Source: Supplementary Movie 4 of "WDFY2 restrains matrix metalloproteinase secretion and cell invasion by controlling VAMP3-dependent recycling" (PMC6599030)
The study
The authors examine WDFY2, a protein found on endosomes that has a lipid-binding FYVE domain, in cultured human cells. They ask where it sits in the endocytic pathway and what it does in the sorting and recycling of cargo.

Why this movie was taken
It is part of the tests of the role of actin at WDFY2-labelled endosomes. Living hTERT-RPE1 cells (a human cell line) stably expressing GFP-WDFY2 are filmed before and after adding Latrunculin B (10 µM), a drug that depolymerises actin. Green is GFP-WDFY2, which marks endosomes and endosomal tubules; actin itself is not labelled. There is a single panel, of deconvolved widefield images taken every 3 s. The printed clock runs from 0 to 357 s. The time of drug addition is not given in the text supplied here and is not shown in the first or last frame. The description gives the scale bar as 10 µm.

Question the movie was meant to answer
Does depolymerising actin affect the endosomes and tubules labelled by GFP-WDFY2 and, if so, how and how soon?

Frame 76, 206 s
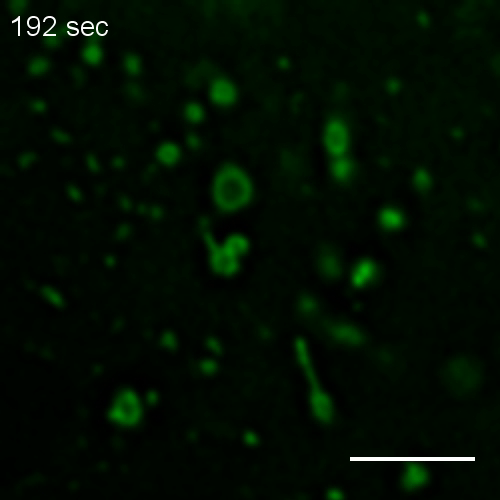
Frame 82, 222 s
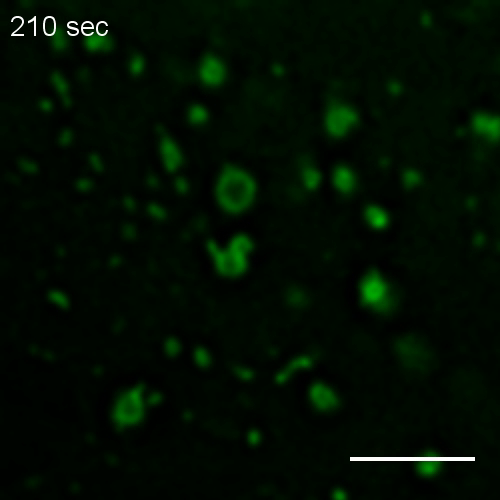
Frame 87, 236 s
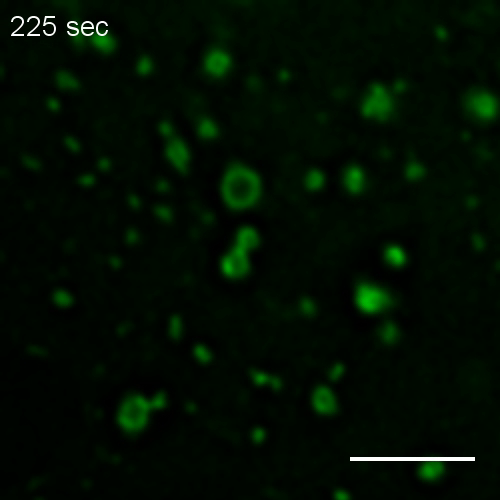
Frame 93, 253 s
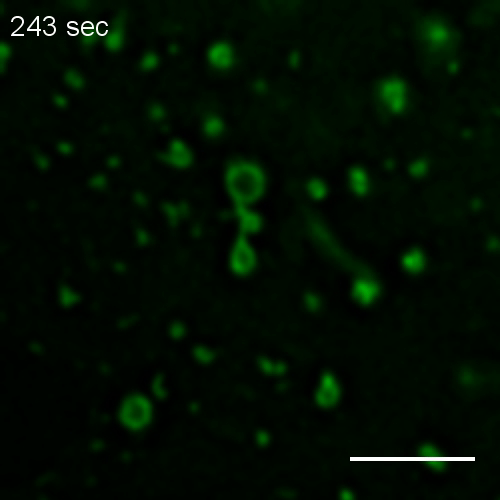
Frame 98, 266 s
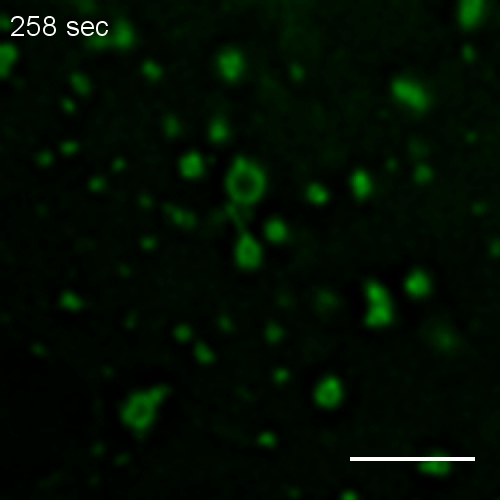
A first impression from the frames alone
A severed tubule divides again and one piece returns to its parent as a bright pole. Seen: the tubule separates by about 207 s, bends and straightens, and appears as two pieces by 222 s. The smaller moves back, touches the parent at 231 s, is joined by a neck at 234 s and is a bright pole on it by 243 s. Inference: cutting may not commit membrane to recycling. The piece may be recaptured by fusion, or an unseen thread may have stayed attached and pulled it back. A carrier that has just left may keep the tethers and fusion machinery that match its parent, and actin might normally help push it away.

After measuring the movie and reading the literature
A shed endosome fragment returns to its parent
In one film of a cell given an actin-dissolving drug, a tubule cut from an endosome split again, and the smaller piece went back to the endosome it came from and stayed there, though whether the membranes fused, and whether the drug mattered, was not tested.

Sorting endosomes send cargo onward by drawing out tubules and cutting them off, and the cut is usually drawn as the point of commitment. In this film, after Latrunculin B, one of the two pieces of a cut tubule goes back. What could not be tested comes first: there is no cargo marker, no 3D data, no count of returns with and without drug, and a path test for a hidden thread was not completed.

The sequence is real. The tubule's neck narrows at 204-207 s, and from 210 s a gap of 13-22 pixels separates it from its parent, with the darkest point below background. Between 219 and 222 s it divides; the pieces hold 17,090 + 8,896 units against 25,784 before. The smaller nearly touches the parent at 225 s, backs off at 228 s and joins at 231 s. A neck and forked protrusion follow, then a bright cap by 243 s. The parent's signal rises from about 35,000 to 46,000-48,000 and stays high to the end. The larger piece never returns.

Fusion is likely but not shown. Nothing departs again, and the rim evens at 291-297 s with total signal unchanged. But the cap stands out for about 45 s, polarity returns by 303 s, and the rise exceeds the piece. The second event shows a similar mismatch, so measured signal may rise on contact alone. GFP-WDFY2 is a peripheral marker that may exchange with cytosol. Docking, or a very faint thread, remains possible.

A second, weaker return occurs at the lower-left endosome: parted at 240-252 s, rejoined at 255 s, with signal 71,033, then 58,884 + 8,366, then 70,290. Its gap is narrow, so a tether is plausible.

The suggestion that actin normally pushes fragments away has no test here. Only about 20 frames precede the drug. None of five untreated films shows a lasting return, but they are short. One shows a parted piece repeatedly nearing its parent, another a stub held on its neck, so lingering nearby is not special to the drug.

The paper says tubules lengthen and pinch off as large fragments; Supplementary Fig. 2 plots length and shows stills. Return was not found in the passages read. The nearest opened paper describes brief kiss-and-run of vesicles with sorting endosomes and speculates on backflow. What is left as new is small: one fragment traced from its cut to lasting return to its own parent, and a probable second. Counting returns per cut in fast 3D, with photoactivated transmembrane or lumenal cargo, with and without drug, would settle it.

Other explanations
1. Unseen thread throughout (15% for the main event; about 40% for the second). For: thin tubules can fall below detection; the piece stays close; raised saddle at 225 s; a stub on a neck is seen in untreated Movie 5. Against: lowest value 2-3, below background, at 210-219 s across up to 22 px, while the neck at frames 79-81 was visible. Deconvolution darkens such gaps, so a very faint thread could be hidden.
2. Docking without fusion (20%). For: the cap remains distinct about 45 s and polarity returns by 303 s; signal gain appears on contact alone. Against: nothing leaves again, rim evens at 291-297 s.
3. Unrelated vesicle returned (about 5%). Against: short track, steady signal of 8-9k, balance within 1% at the split. The largest step is about 11 px, at the last interval.
4. Focus or projection overlap (about 5%). For: single-plane widefield. Against: lasting signal gain; a neighbouring punctum stays at 7.2-9.9k.
5. A variant, not an alternative: the parent reached out and caught the piece. For: neck and forked extension at 231-237 s, parent centroid shifted about 10 px, though that shift partly reflects adding the piece to the object. Still recapture.

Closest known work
Nearest opened: PMC9359993 (FERARI, Nat Commun 2022; passages). Rab5 and Rab11 vesicles make repeated kiss-and-run contacts with SNX1 sorting endosomes in worm and mammalian cells, with speculated backflow of missorted cargo. Same: carriers re-contact sorting compartments. Differs: contacts are short and end in departure, and no passage read follows a piece from its cut back to its own parent, or shows lasting rejoining. What is left as new: one such traced history, with a second weaker one.
Not opened, abstracts only: PMC3380866 (actin depolymerisation enlarges endosomes; an attempt to open it failed at the call limit); PMC9274145 (Coronin 1C, confined actin and bud fission); PMC8654373 (CapZ, excess F-actin impedes early endosome fusion); PMC3091875 (tubule fission triggers maturation of the remaining endosome). None of these abstracts mentions return of a fragment. Full texts could hold a closer case.

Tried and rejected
Signal gain as evidence of extra cargo, or as proof of fusion: rejected, because the second event shows a comparable deficit apart and excess when joined. Levelling of the cap as proof of fusion: rejected, because polarity returns by 303 s. Movie 5 as a no-drug return: rejected, the stub stays on a visible neck. Movie 11 as a no-drug return: near-contacts and a faint neck at frames 27-28, separate at 29-30, no lasting rejoining. Central chain at 234-255 s: linked objects that let go, not a return. Movies 1, 3, 7: extension and retraction, no clear return in the sampled frames. Could not be run (call limit): least-intensity path test for a thread in both events, rim-profile test of the cap, opening PMC3380866, and a systematic count of returns per cut before and after drug.

